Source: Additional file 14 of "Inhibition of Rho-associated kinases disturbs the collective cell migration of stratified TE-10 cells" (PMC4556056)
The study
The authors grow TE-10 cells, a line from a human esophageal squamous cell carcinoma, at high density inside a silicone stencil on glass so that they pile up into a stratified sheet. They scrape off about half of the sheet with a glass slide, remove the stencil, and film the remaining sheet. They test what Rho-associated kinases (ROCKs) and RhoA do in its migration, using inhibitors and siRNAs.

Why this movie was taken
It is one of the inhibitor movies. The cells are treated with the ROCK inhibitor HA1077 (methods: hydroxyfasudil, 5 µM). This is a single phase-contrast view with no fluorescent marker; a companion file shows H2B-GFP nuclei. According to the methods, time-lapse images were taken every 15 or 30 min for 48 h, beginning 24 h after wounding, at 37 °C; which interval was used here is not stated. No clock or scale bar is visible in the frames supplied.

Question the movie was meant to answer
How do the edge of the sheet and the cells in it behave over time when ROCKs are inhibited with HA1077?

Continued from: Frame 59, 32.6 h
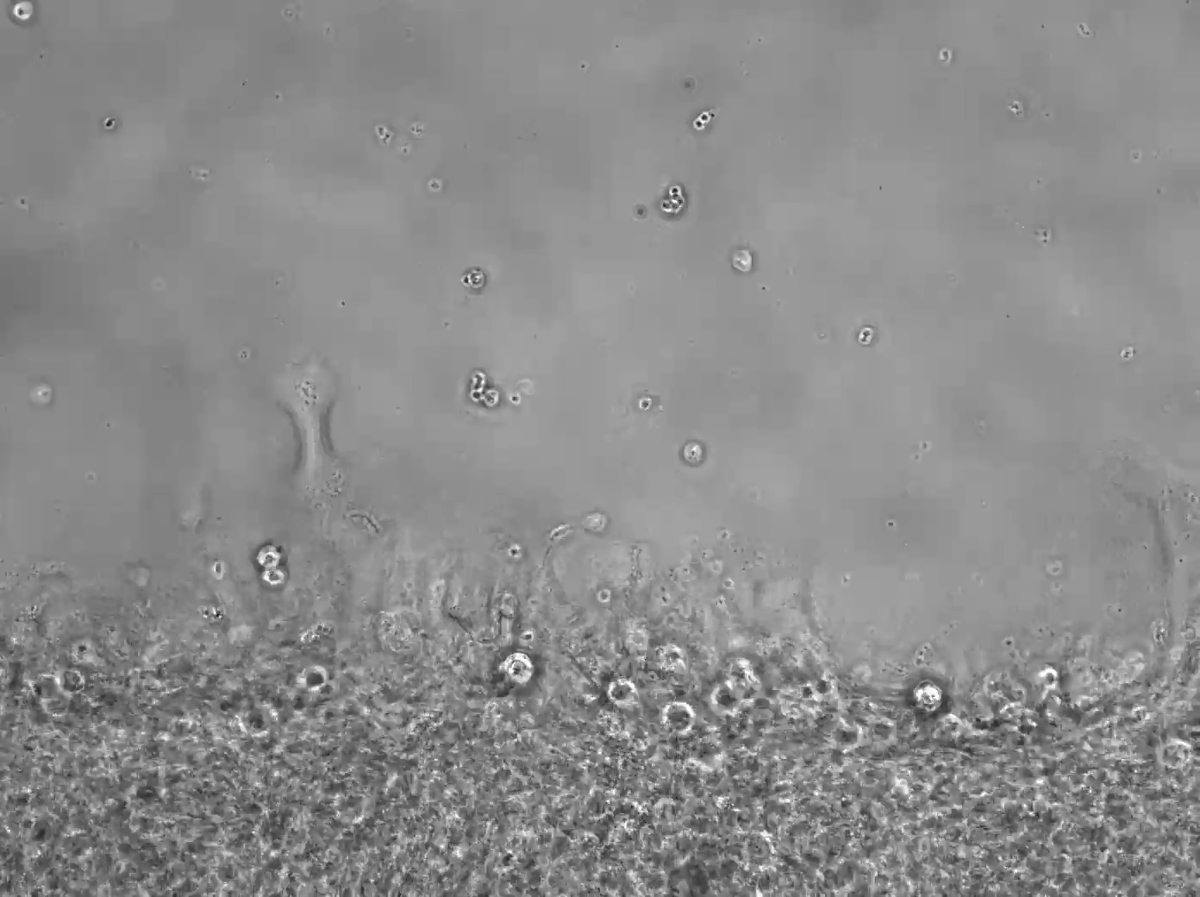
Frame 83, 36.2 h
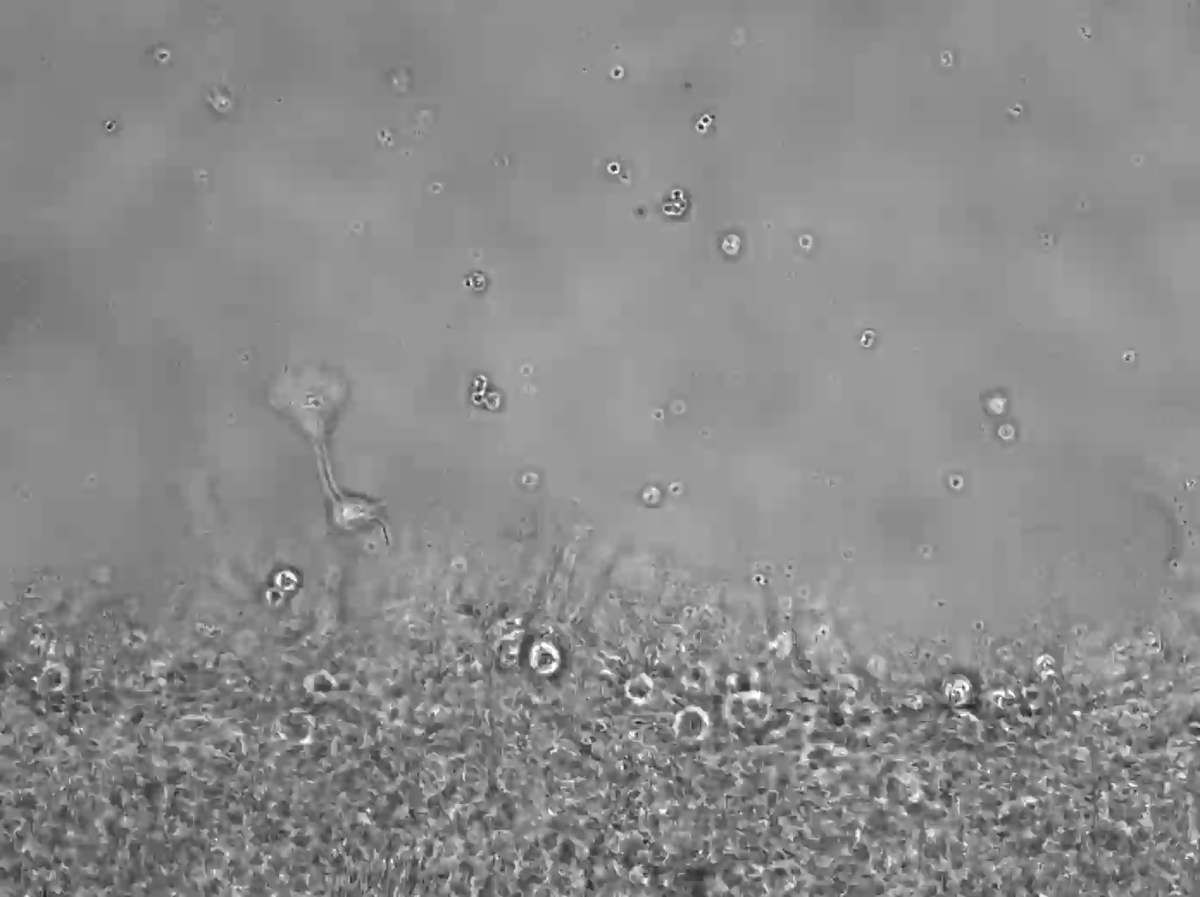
The fan-tipped cell is gathering its body into a compact base while its front stays spread. The fan broadens as the stem thins, and from about 35.6 h a compact body with a short tail toward the sheet stands out at the sheetward end. The companion H2B-GFP film shows that this base holds the cell's only nucleus, with none in the fan, so this is one cell and not a second one arriving. It is not pulling ahead of the sheet: its nucleus gains no ground outward and only slides along the margin. A broad lamella with a long, unreleased connection fits weak contraction under HA1077, although the body has plainly drawn itself together.

The mid-margin strand withdraws by about 35 h, and straight parallel processes become clear nearby. The concave edge seems slightly more filled by thin spread cells, and its far-side stem fades, by retraction or flattening.

Several rounded edge cells slide sideways toward the concave margin by up to about a cell diameter, more than specks on the glass, and nuclei beneath drift the same way while creeping outward. The basal layer is therefore flowing obliquely, partly along the edge. The rounded pair slips back toward the sheet, so its earlier outward step was not sustained advance.

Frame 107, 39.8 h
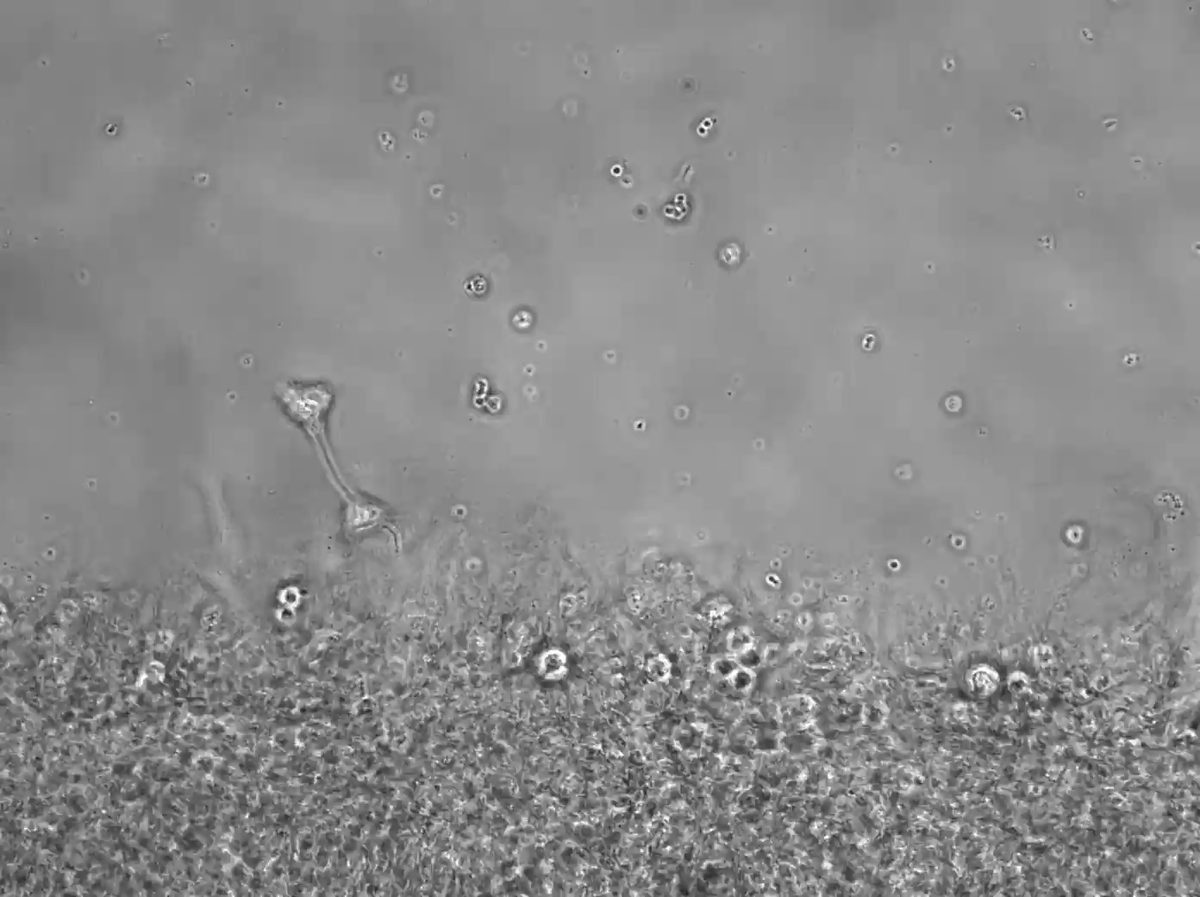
The fan-tipped cell is pulling its broad front in while keeping its attachments. From about 37.4 h the thin lamella narrows into a thicker, granular head, yet the stem and compact base stay put. A cell under HA1077 can therefore still withdraw a lamella, perhaps through residual myosin activity or lost adhesion. Although compact bodies now sit at both ends, this is still one cell: in the companion H2B-GFP film only the base contains a nucleus, so the head is cytoplasm held out on a long stem.

At the edge, the clearest gain is local: near mid-margin the thin fringe becomes denser and forms a low, rounded lobe by 38 h, probably spreading basal cells, while nuclei elsewhere keep creeping outward by about a seventh of a nuclear length. The parallel processes nearby shorten and disappear, by withdrawal or by being overtaken by the lobe. Fine strands on the concave edge appear as the picture sharpens, so their growth is uncertain.

Behind the lobe, a bright rounded cell gives way to smaller touching bodies by 39.8 h. No mitotic chromosomes are visible there in the companion film, so fragmentation or regrouping of loose cells is likelier than division.

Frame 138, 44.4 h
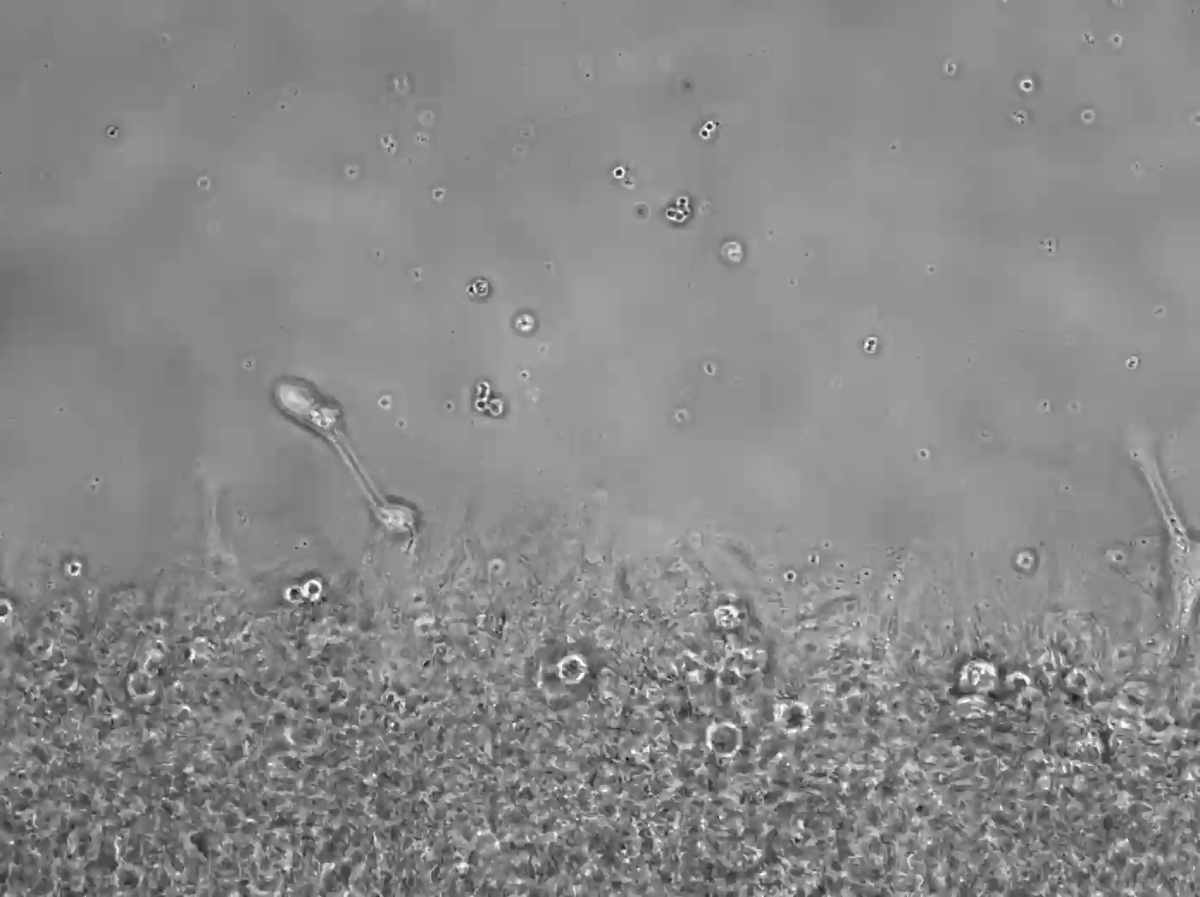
The sheet gains ground through its basal layer while the cells lying on top lag. Around mid-margin the fringe spreads outward by roughly a cell diameter, and fine parallel processes fill the notch beside the lobe. Behind it, nuclei in the companion H2B-GFP film move outward by about a fifth of a nuclear length, and more slowly deeper in. The coarse upper texture moves only about half as far, and the long-lived rounded cells barely advance. The basal cells are therefore probably moving together and sliding beneath a loosely coupled upper layer.

The fan-tipped structure does not retract into either end. After about 42 h its granular head pushes out a smooth, rounded lobe, while the nucleated base slides along the margin and the stem lengthens and straightens. One cell is being drawn out between a migrating body and a fixed front, and weak contraction under HA1077 could help the stem persist.

At the margin's opposite end, a second long process with a faint spread tip emerges from about 42 h, so such elongation is not unique to one cell.

The touching bodies stay clustered. A large rounded cell deeper in persists for nearly 4 h, rather long for ordinary mitosis.

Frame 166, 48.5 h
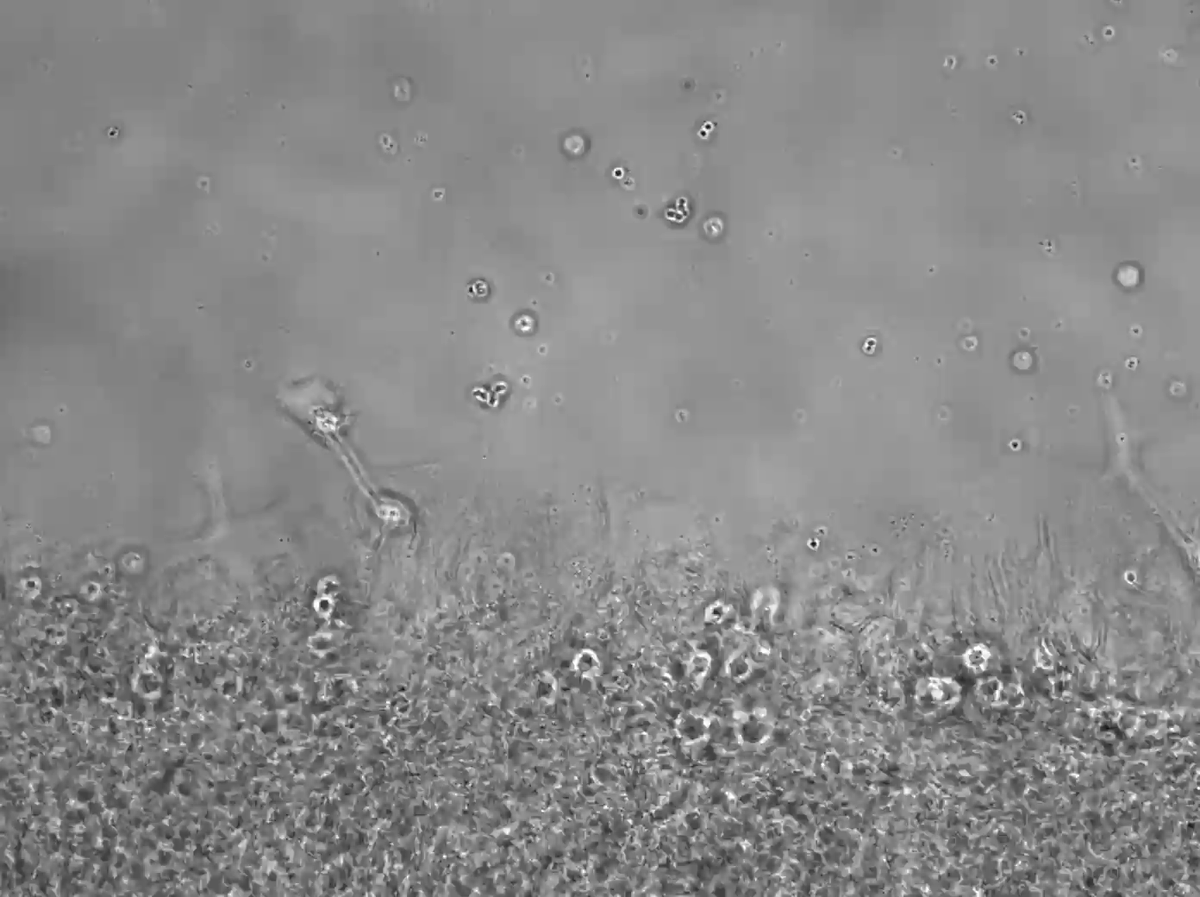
The basal layer keeps spreading while the thick sheet lags, so the thin zone between them widens. Toward the concave margin, straight parallel processes lengthen outward from about 46 h, and behind them coarse piled tissue gives way to smoother texture. Upper cells may be dropping into the spreading layer or being left behind.

The attached tethers diverge. The fan-tipped one flattens its smooth lobe back into a thin fan from 45.7 h, but its granular head and base barely move and the stem does not lengthen further, so protrusion is not becoming net travel. At the concave margin's far side, the long process thins, then pushes a faint extension outward late, by 48.5 h. Lamella formation thus persists under HA1077, with little sign of rear release.

More rounded bodies collect along the margin and over the glass, probably cells shed or loosening. The large rounded cell I followed drifts sideways and remains recognisable to at least 47.8 h, making ordinary mitosis unlikely.

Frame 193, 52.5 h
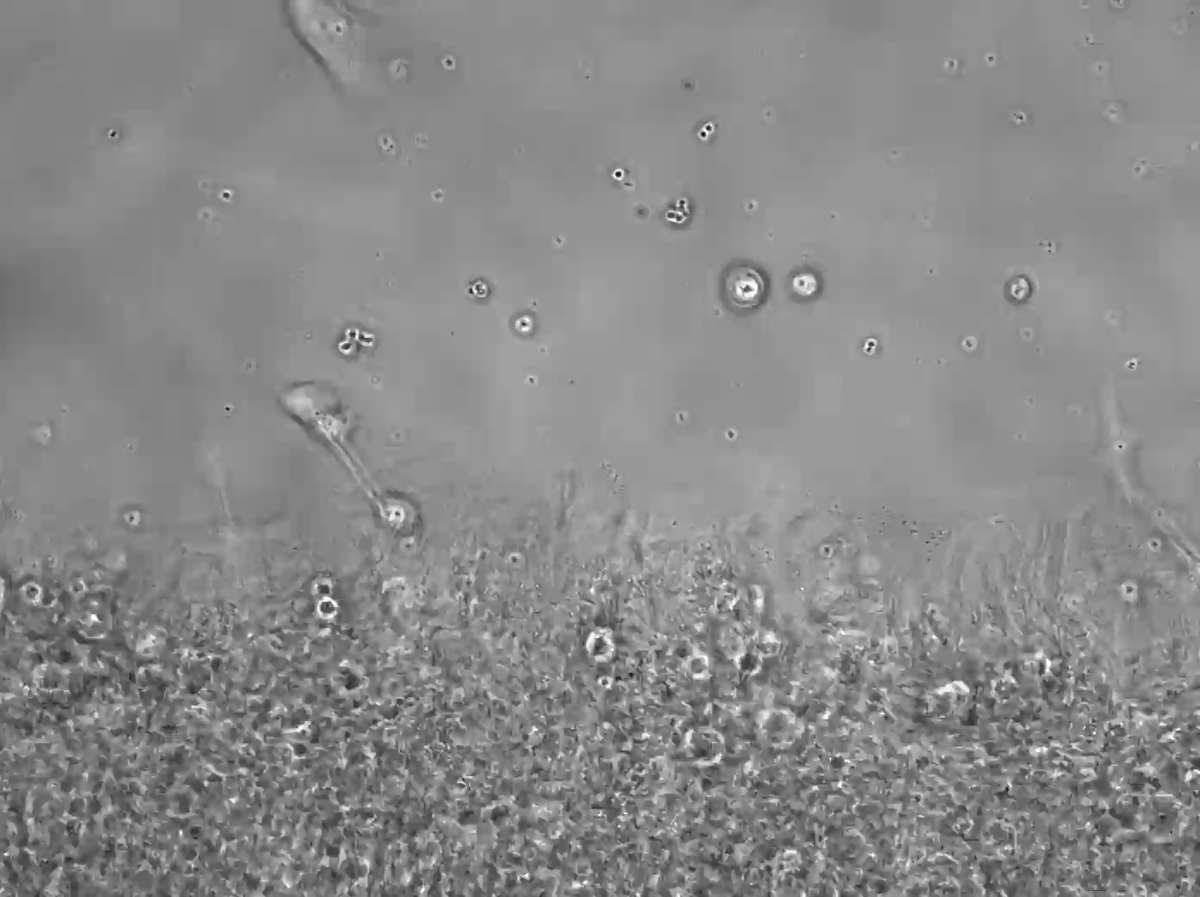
The whole sheet is inching onto the glass together. Front and deeper nuclei in the companion H2B-GFP film, and the coarse tissue farther back, move outward by about an eighth of a nuclear length, so the layers are for now better coupled than before. At the concave margin, straight processes extend slightly farther outward, the thin layer between them looks fuller, and the step at the edge of the coarse tissue fades. Spreading basal cells are probably filling the bay.

The fan-tipped cell still gains no ground: its thin lamella gathers into a compact, elongated head by 52.5 h and its stem thins, while head and base hold their places. Protrusion and withdrawal therefore continue under HA1077 without release of either attachment.

Loosely held cells are leaving. By 50.5 h one large rounded cell near the concave margin has gone and a similar one appears ahead of it, then moves farther out with a smaller companion, faster late on. Its chromatin is small and bright in the companion film, so it is probably a dying cell shed and drifting passively.

From about 51.9 h a broad, tapered body enters from the far open side. It contains a smooth nucleus, so it is a flattened cell, either crawling or drifting, and not debris.

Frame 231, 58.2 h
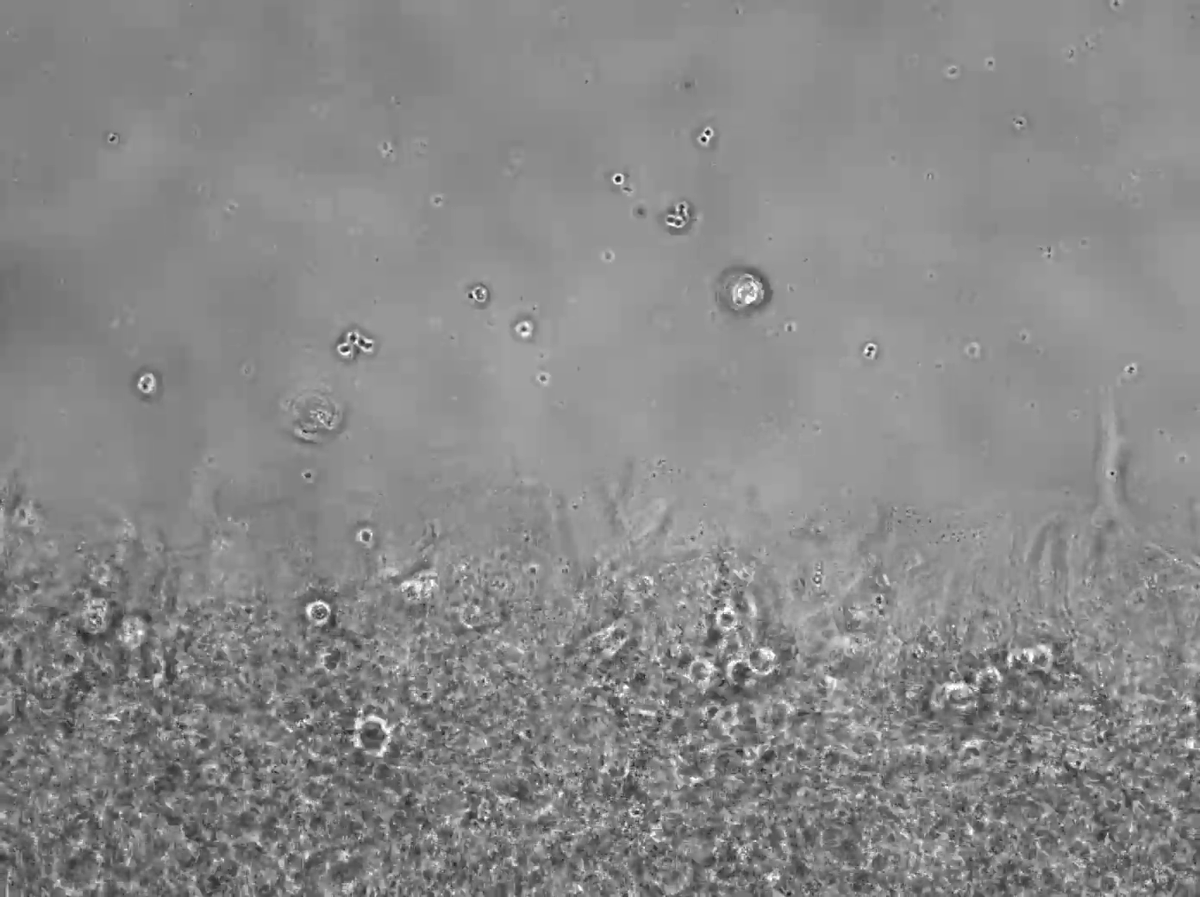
One fan-tipped tether finally gives way, and the cell leaves its front behind. Head, stem and base hold until about 53.6 h; in the next image, by 54.0 h, the stem is gone and the compact base has flattened. In the companion H2B-GFP film the nucleus that sat in the base stays there, at the sheet's edge, through 58.2 h. The cell body has therefore respread into the thin layer, and the stem, not the base, failed. The rounded, granular body left where the head was shows no nucleus, so it is probably a stranded piece of cytoplasm. Losing the stem within half an hour suggests recoil of a strand under tension despite HA1077, though simple thinning and breakage would look similar.

The basal layer keeps spreading. Thin, broad lobes reach farther out at mid-margin from about 55 h, the far end fills with tissue, and the concave bay fills until the long process there stands upright from the layer, its slanting stem fading. Nuclei move outward at all depths by about an eighth of a nuclear length; the rounded cells above hardly advance.

One of those rounded cells is replaced by an elongated body by 56.2 h, perhaps respreading. The tapered cell leaves the field by 57.3 h, while the large shed cell has stopped drifting and probably settled.

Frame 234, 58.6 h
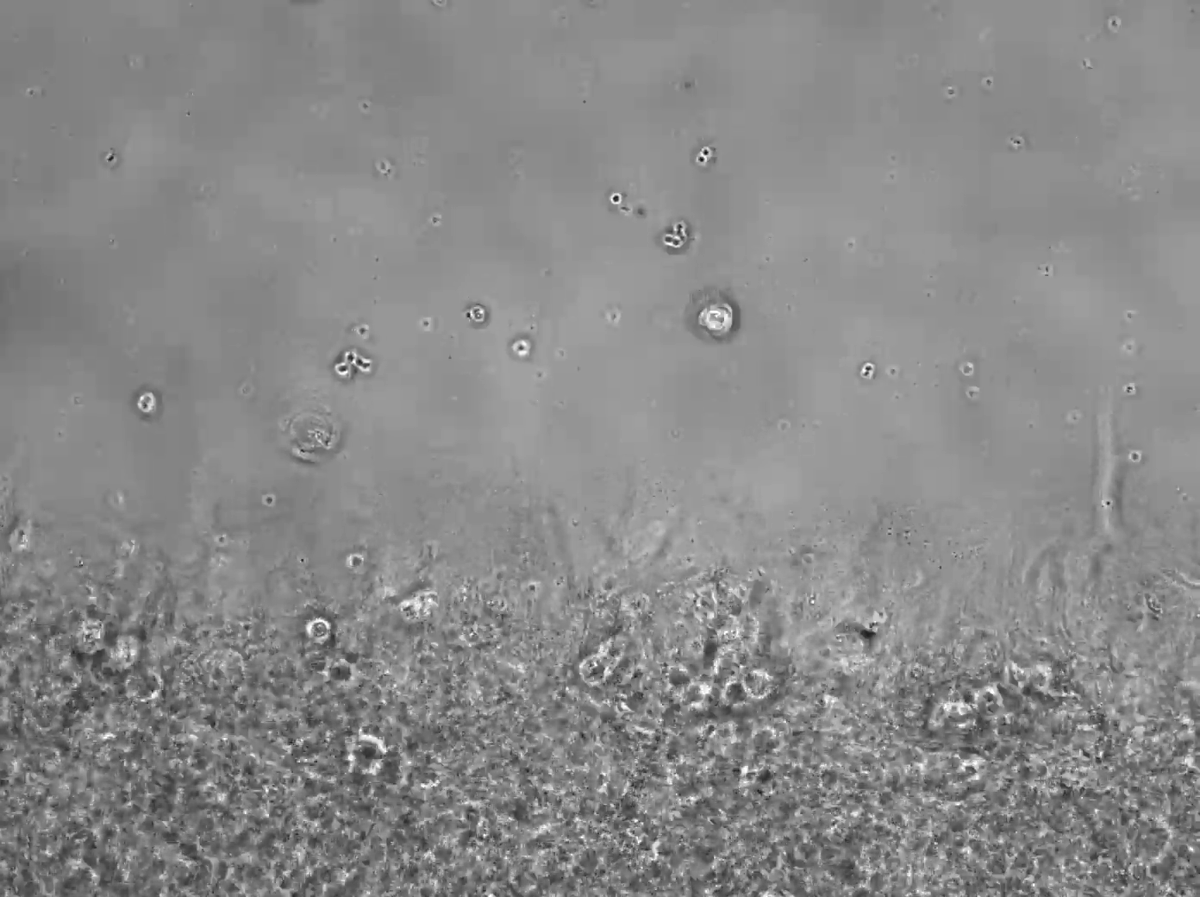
The sheet stays in place, and the largest changes are among the loosely held cells on it. The whole field jumps toward the sheet between 58.3 and 58.6 h, carrying glass specks and margin together, so this is not tissue retraction. Relative to those specks, most rounded edge cells and the granular remnant of the broken tether hold position. The mid-margin rounded cluster abruptly regroups and loses its crisp outlines, and a compact, dark-edged body appears nearby. Loose cells resettling, shedding or dying could explain this; slow crawling would not.

The large shed cell slides sideways by roughly half its diameter, so my view that it had settled was premature. New small particles also appear, making a fluid disturbance or a gap in recording plausible.

Beside the filled bay, the upright process keeps its faint tip in view while its base shifts with the field, possibly a small extension under HA1077. Further basal spreading is not clear over this step.

